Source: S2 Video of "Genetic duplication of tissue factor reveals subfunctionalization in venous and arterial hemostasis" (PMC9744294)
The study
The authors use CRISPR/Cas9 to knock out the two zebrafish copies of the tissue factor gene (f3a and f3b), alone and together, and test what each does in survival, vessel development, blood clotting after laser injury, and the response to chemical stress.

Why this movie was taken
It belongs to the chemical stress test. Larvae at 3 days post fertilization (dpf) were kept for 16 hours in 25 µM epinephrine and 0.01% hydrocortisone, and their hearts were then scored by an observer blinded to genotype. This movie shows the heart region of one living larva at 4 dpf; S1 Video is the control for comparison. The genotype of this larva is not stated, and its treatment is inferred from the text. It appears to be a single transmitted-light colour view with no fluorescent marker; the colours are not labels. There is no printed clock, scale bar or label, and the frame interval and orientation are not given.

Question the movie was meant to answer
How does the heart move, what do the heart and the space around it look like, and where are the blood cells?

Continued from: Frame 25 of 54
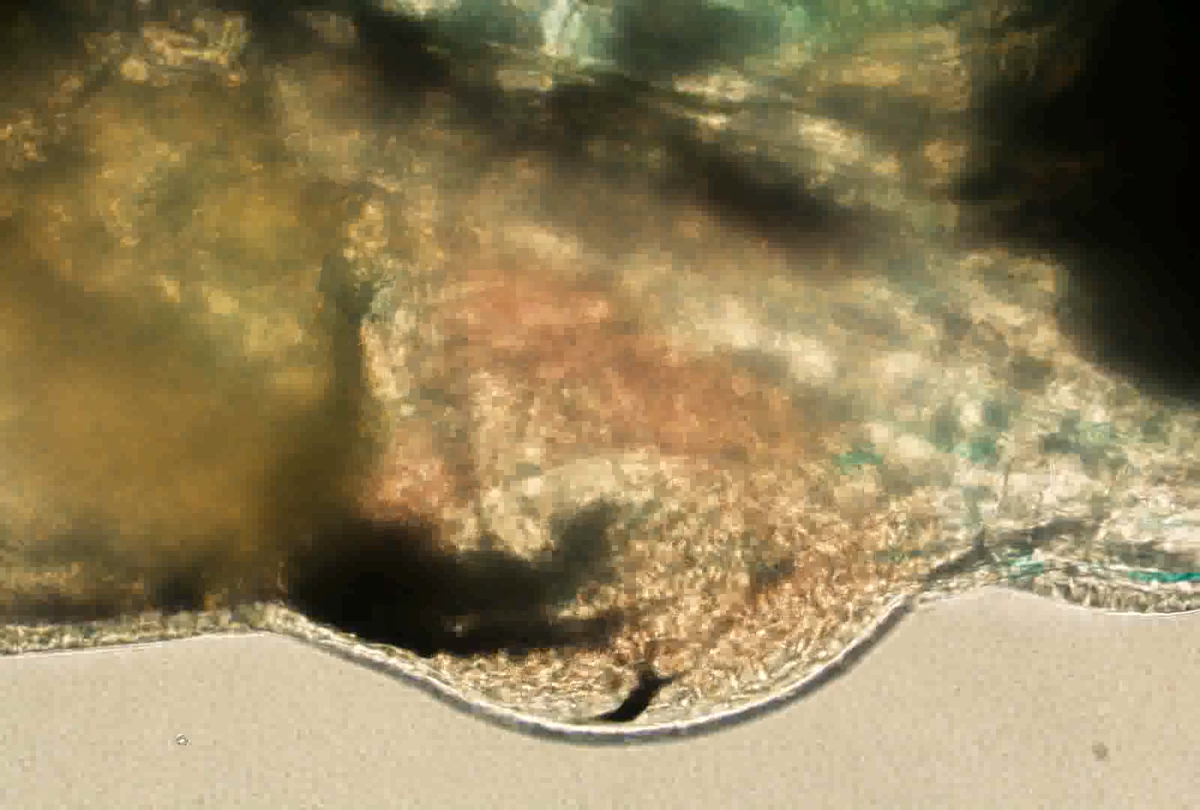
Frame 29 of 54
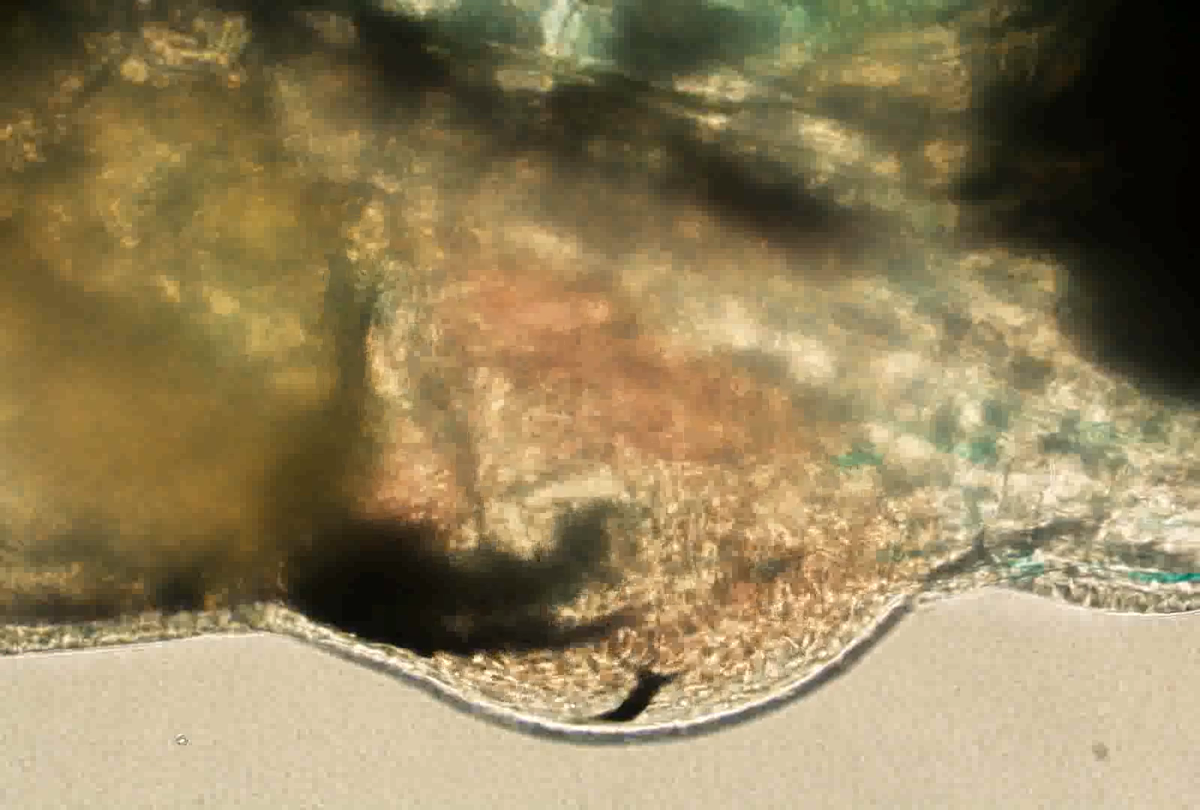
The heart finishes relaxing and begins its fourth contraction. The pale arch reaches its full width early in this interval and then narrows frame by frame into a thin band. Meanwhile the head-facing edge of the oval-cell crowd draws sharply toward the pigment over two frames, rather than one, probably because the contraction fell across the sampling times. The fold beside the yolk darkens and reaches the pigment, and a second fine strand reappears near the pigment's inner tip. The strand's return at the same stage as in the previous cycle suggests real tissue repeatedly pulled taut or into focus, possibly wall near the venous end.

The hemoglobin-tinted patch between the fold and the yolk shows no change that clearly follows the beat, so blood collecting at the inflow side cannot be read from it. The main deep tinted area keeps its extent, and I still see no ejection.

Oval cells beside the moving edge are dragged toward the yolk with it, and the tint gathers in patches just outside it toward the head-facing body wall. This is the same inward pull seen at the start of each earlier beat.

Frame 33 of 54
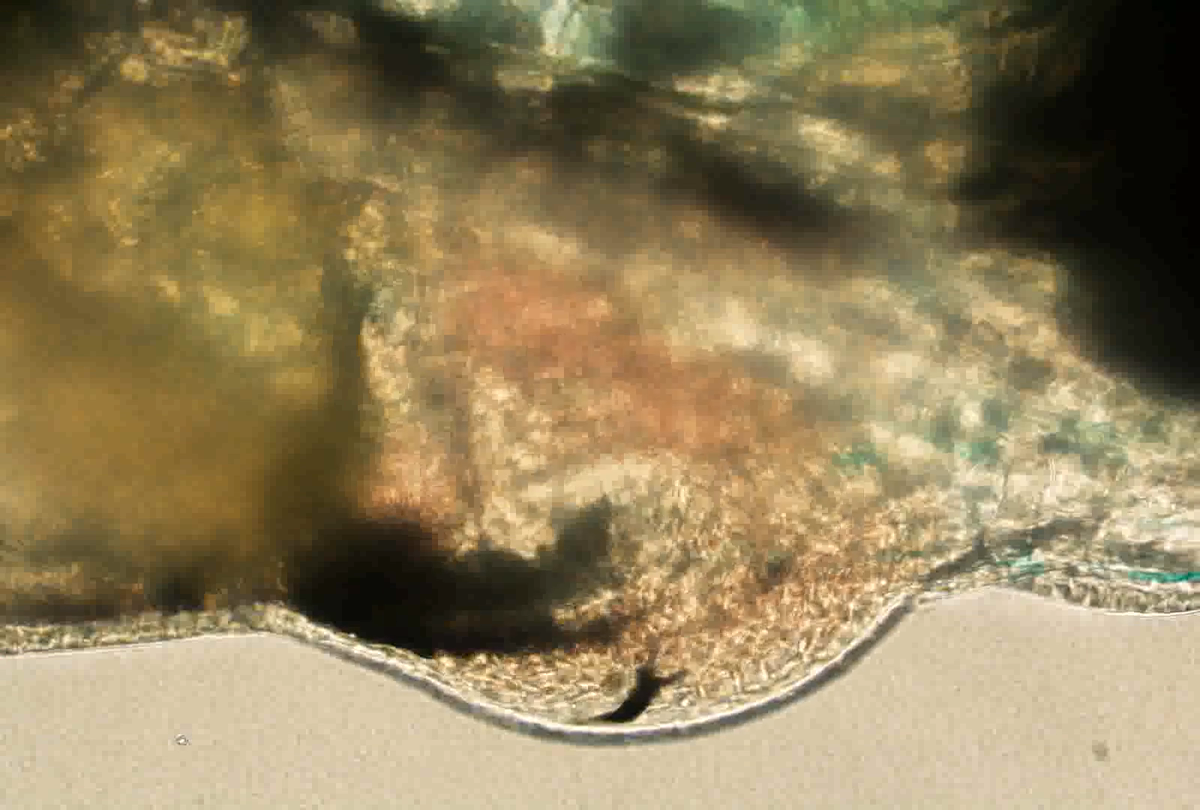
The heart goes through its fourth push and most of the following release, on the same schedule as the earlier three. The pale, striated tissue, probably chamber wall, spreads around the head-facing side of the pigment's inner tip over two to three frames, and the tip hooks over with it. The cap then breaks into grain, oval cells fill in, and the smooth, cell-poor arch broadens again. The thinning of the arch in my last note was the first half of this same contraction.

The tissue between the fold and the arch turns paler and coarsely granular, so a little blood may have shifted there, or the wall may have changed focus. The main tinted region barely changes, so ejection is still not visible.

As the cap spreads, the oval cells ahead of it again move headward together for about two frames, then stop as it breaks up. Near the body wall, a round outline beside the melanophore stays put while the cells around it shift. The wall moves the cells it reaches in a directed burst each beat, but nothing here shows that they travel on into a vessel.

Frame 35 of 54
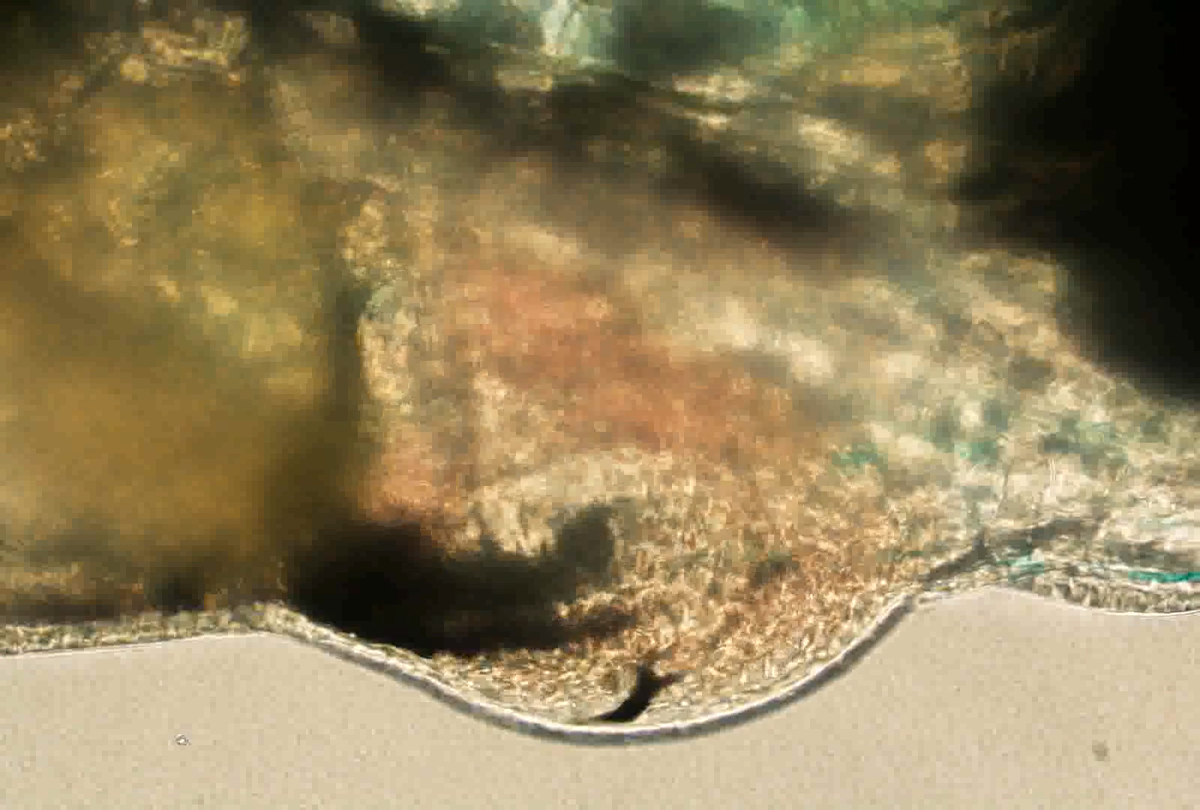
The heart wall completes the recovery phase of its fourth out-and-back movement, and the motion reaches the venous side. Over two frames the pale arch spreads toward the yolk until it meets the fold and regains its full width. The fold's lower end softens and breaks off above the pigment, while short, fine strands appear beneath the arch. Because the arch lengthens as the fold slackens, the two are probably parts of one connected piece of wall or attached tissue, though a focus change as the tissue tilts could contribute.

Between fold and arch, the pale granular tissue shrinks and some hemoglobin tint returns, so the paling in my last note was temporary. Blood may have seeped back, or the overlying wall moved away. The main tinted region stays full, still without visible ejection.

On the head-facing side of the pigment's inner tip, now a rounder knob, oval cells stand out more individually as the region swells, and they drift slightly back toward the yolk after their headward burst. Such a return fits cells rocked in place outside the heart, or a relaxing chamber refilling with them.

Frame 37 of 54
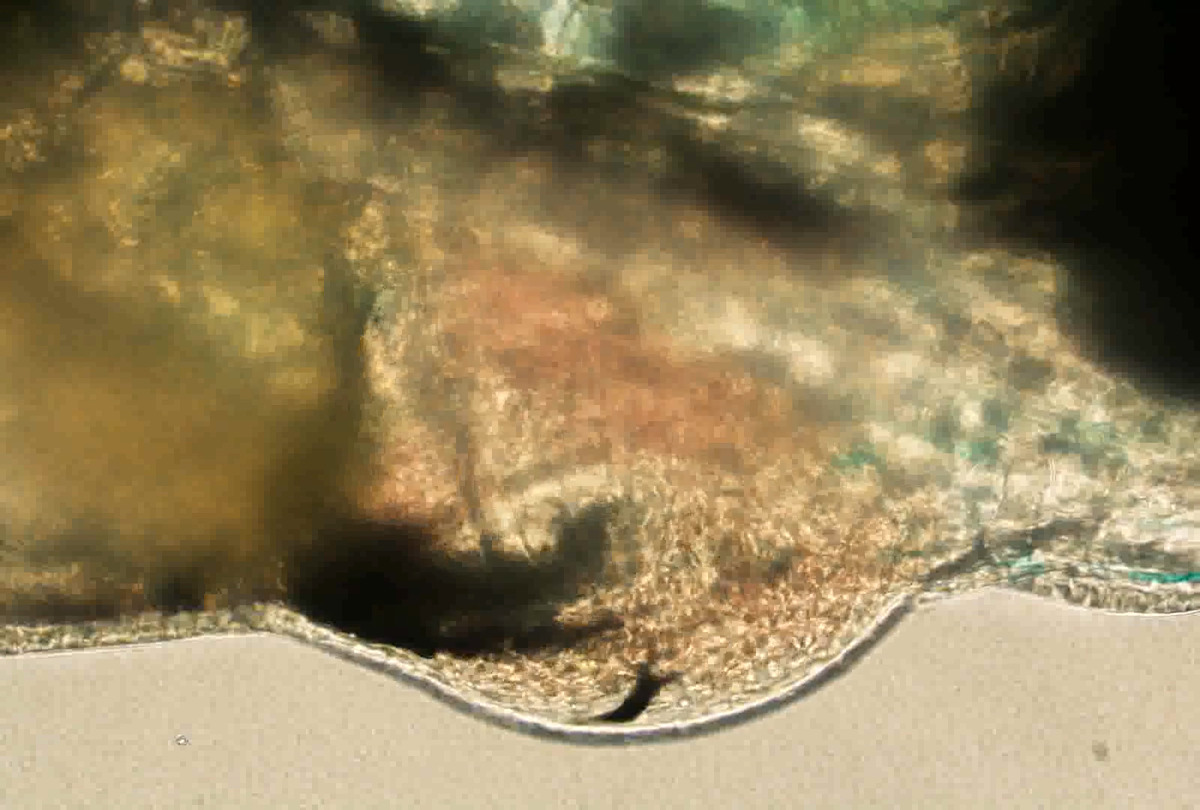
The heart starts its fifth beat, and the first and largest movement is again an abrupt inward one. Within one frame the head-facing edge of the oval-cell crowd snaps toward the pigment, taking nearby cells with it, and the pale arch begins to narrow. The fold beside the yolk re-forms as a dark strand reaching the pigment and stays taut in the next frame, while the arch pulls away from it and shortens. Only then does the pigment's inner tip lean headward, and a smooth, greyish, faintly striated rim starts along its head-facing side where separate oval cells lay. The order of inward snap, then rim, has held in every beat so far, so it supports a coordinated contraction.

Pale granular tissue broadens again between fold and arch, and the hemoglobin-tinted patch beside the yolk does not deepen as the fold tightens. The main tinted region still does not empty.

Tint strengthens just outside the snapped-in edge toward the head-facing body wall, consistent with crowded red cells occupying the space the edge gave up.

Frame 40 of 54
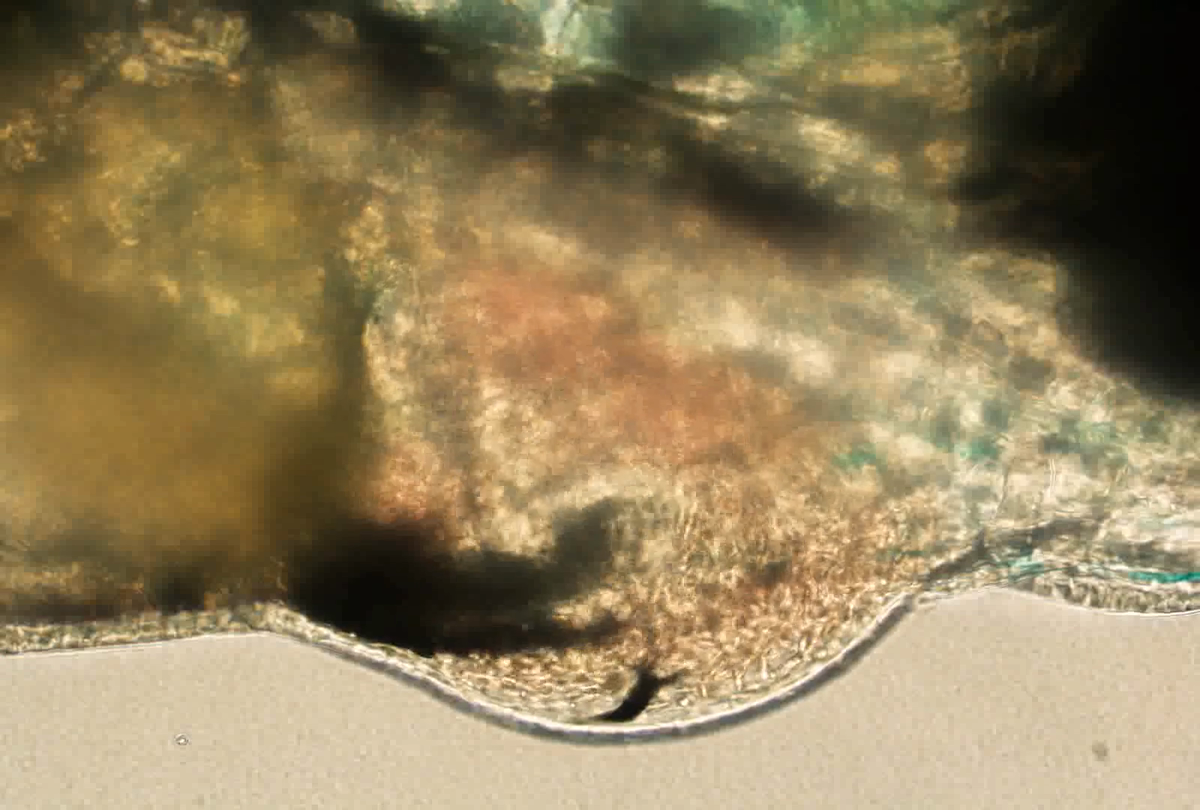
The heart wall carries on its fifth push into the crowd of oval cells, and the venous side slackens as it does so. The smooth rim on the head-facing side of the pigment's inner tip widens over three frames into a pale, faintly striated cap, while the pale cleft above the pigmented prong opens and the arch shrinks to its narrowest. Meanwhile the fold beside the yolk, darkest at first, blurs from its lower end upward until it no longer clearly reaches the pigment. Tightening, then advance with release, suggests that tension passes through connected tissue, though tilt through focus could soften the fold too.

This advance takes as long and reaches about as far as the earlier ones, so the beat is even. The arch narrows while the region headward of the tip widens. Such alternation would suit two chambers working out of step, one passing fluid to the other, but no wall between them can be traced.

The oval cells ahead of the cap travel headward together, about half a cell length per frame, through most of this interval. The pale granular tissue between fold and arch broadens slightly, and the main tinted region stays full, so motion still comes without visible ejection.

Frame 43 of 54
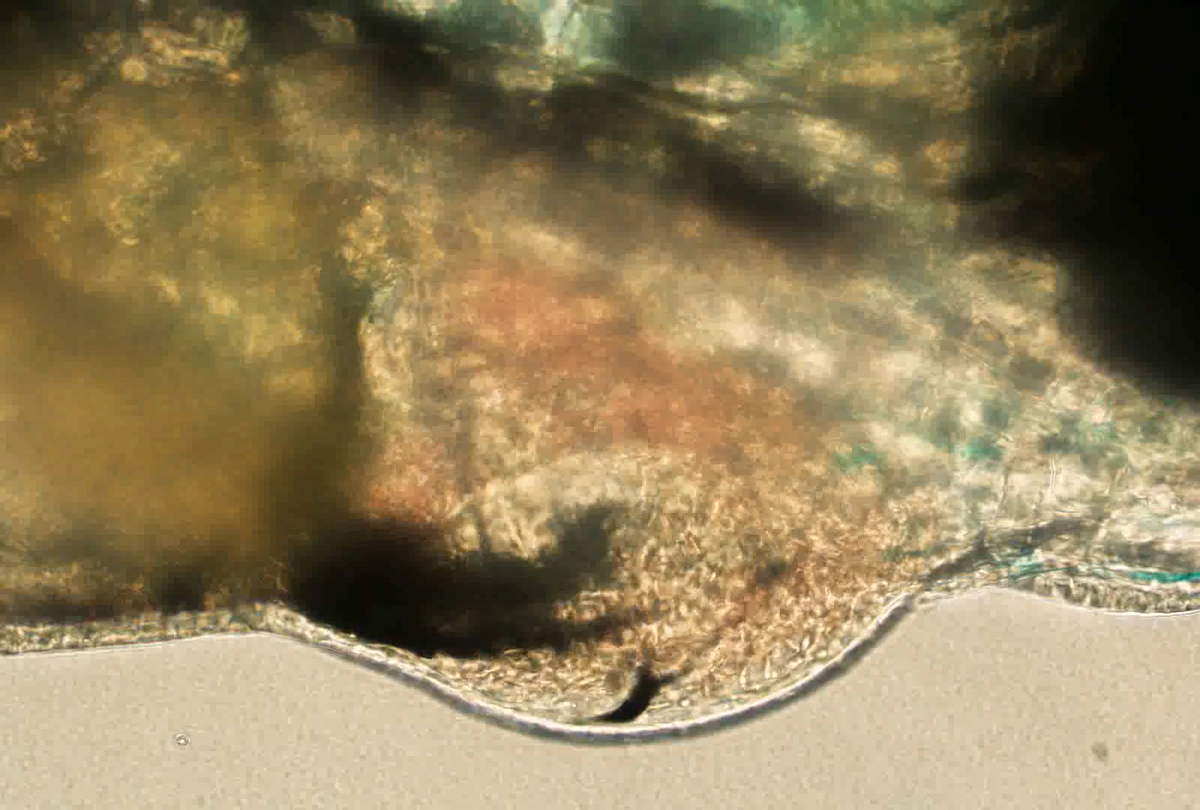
The heart wall is recovering from its fifth push, completing another out-and-back movement. The smooth cap on the head-facing side of the pigment's inner tip narrows first, then breaks into grain as separate oval cells close in. The pale, cell-poor arch meanwhile broadens deep to the tip and spreads toward the yolk until it meets the fold, with short strands reappearing beneath it. The fourth recovery ended in nearly the same configuration, so the wall moves along a repeatable path, as expected from a regular beat in a tethered heart rather than random drift.

Some hemoglobin tint returns across the pale granular tissue between fold and arch, again after the cap withdraws. Blood may seep back there, or overlying wall may move away. The main tinted region remains full, without visible ejection.

The oval cells beside the tip and near the head-facing body wall return close to where they lay one beat earlier, but their pattern no longer matches that of several beats ago. They are rocked by each beat and mix slowly, which fits loose, packed cells better than a rigid clot or a circulating stream. The round outline beside the melanophore stays put.

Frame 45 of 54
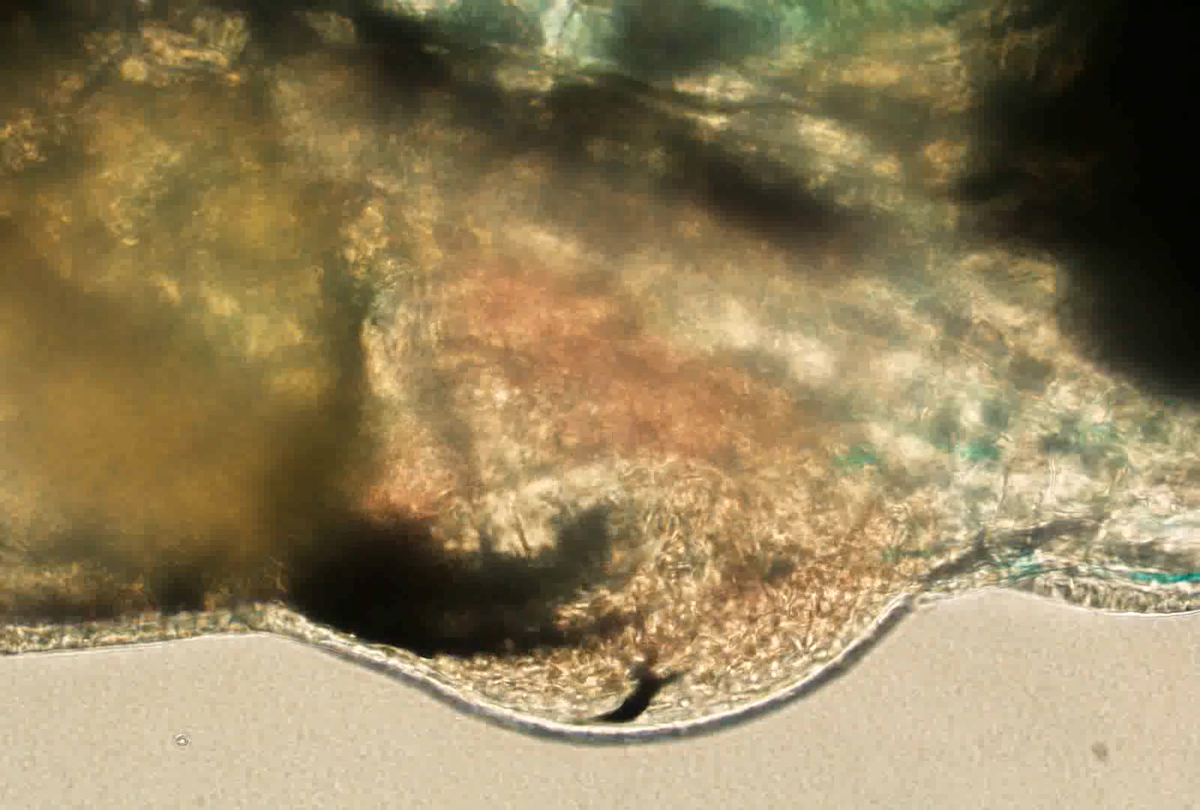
The heart begins its sixth beat with the same abrupt inward movement that opened the others, which is the largest single step of each cycle. Between the last two frames the head-facing edge of the oval-cell crowd snaps toward the pigment, and the cells just ventral to the pigment's inner tip are carried toward the yolk. The pale arch starts to narrow from its full width, and the pale granular tissue between fold and arch brightens. Short strands run from the arch to the pigment. The broad striated cap has not formed, as expected at this stage, because in every cycle it follows the snap by about two frames.

Oval cells now occupy the head-facing half of the arch, leaving a shorter cell-poor area near the fold. The arch is therefore probably not a fixed wall throughout; part of it may be a gap, or a cell-poor part of a chamber, that red cells enter as its outline changes.

The hemoglobin-tinted streak near the head-facing body wall spreads into a looser patch as the edge moves away from it, suggesting that cells there are still mobile rather than clotted. The deep tinted region remains full, without visible ejection.

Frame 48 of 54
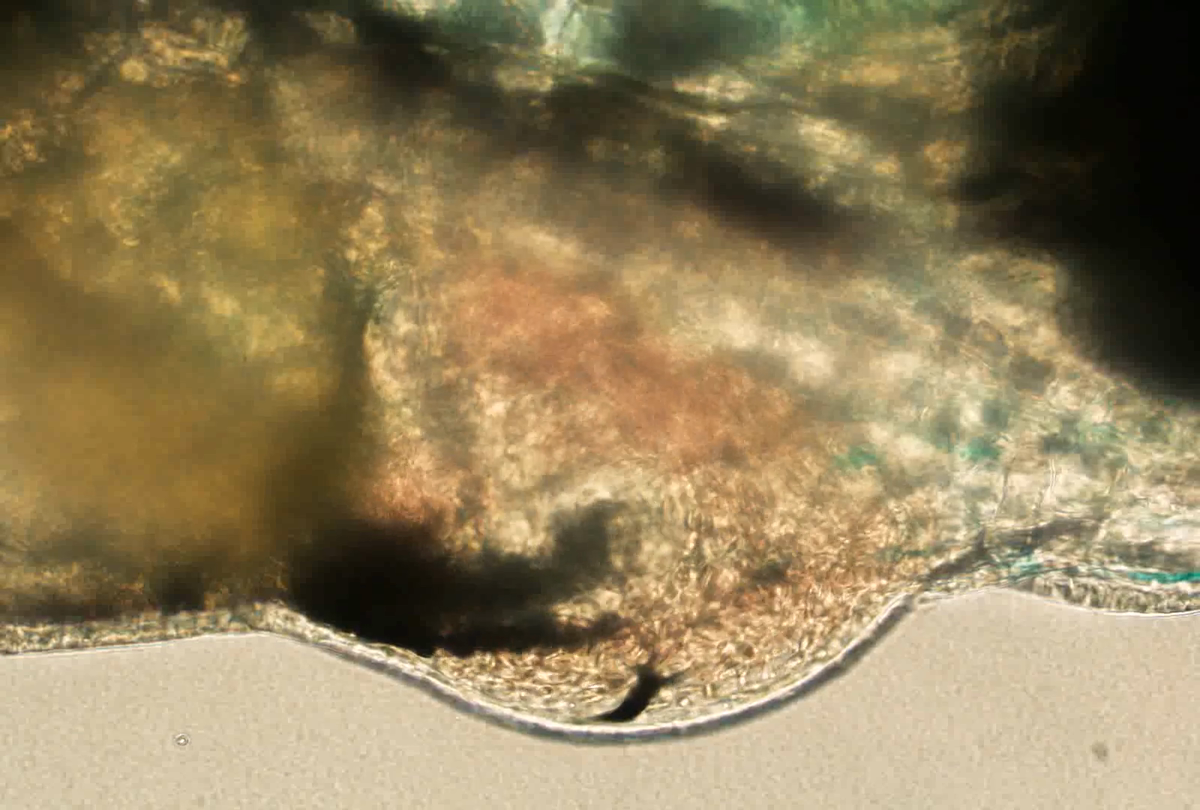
The heart wall makes its sixth push, two to three frames after the inward snap in my last note, as in every earlier beat. The fold beside the yolk darkens down to the pigment within one frame, the short strands beneath the arch vanish and the pigment's inner tip hooks headward. Over the next two frames the fold softens, while a smooth, greyish cap widens along the tip's head-facing side, the arch narrows and the cleft above the pigmented prong opens. Snap, fold and push are therefore successive parts of one contraction cycle rather than separate weak beats.

Oval cells ahead of the cap move headward together, by about half a cell length per frame, and several along its edge lie lengthwise against it. Red cells squeezed and sheared by a moving wall would line up in this way, whether they lie outside the heart or in a chamber beside the cap. Tint stays gathered toward the head-facing body wall.

Pale granular tissue broadens between fold and arch, but the main tinted region stays full, so even this recurring contraction shows no visible ejection from it.

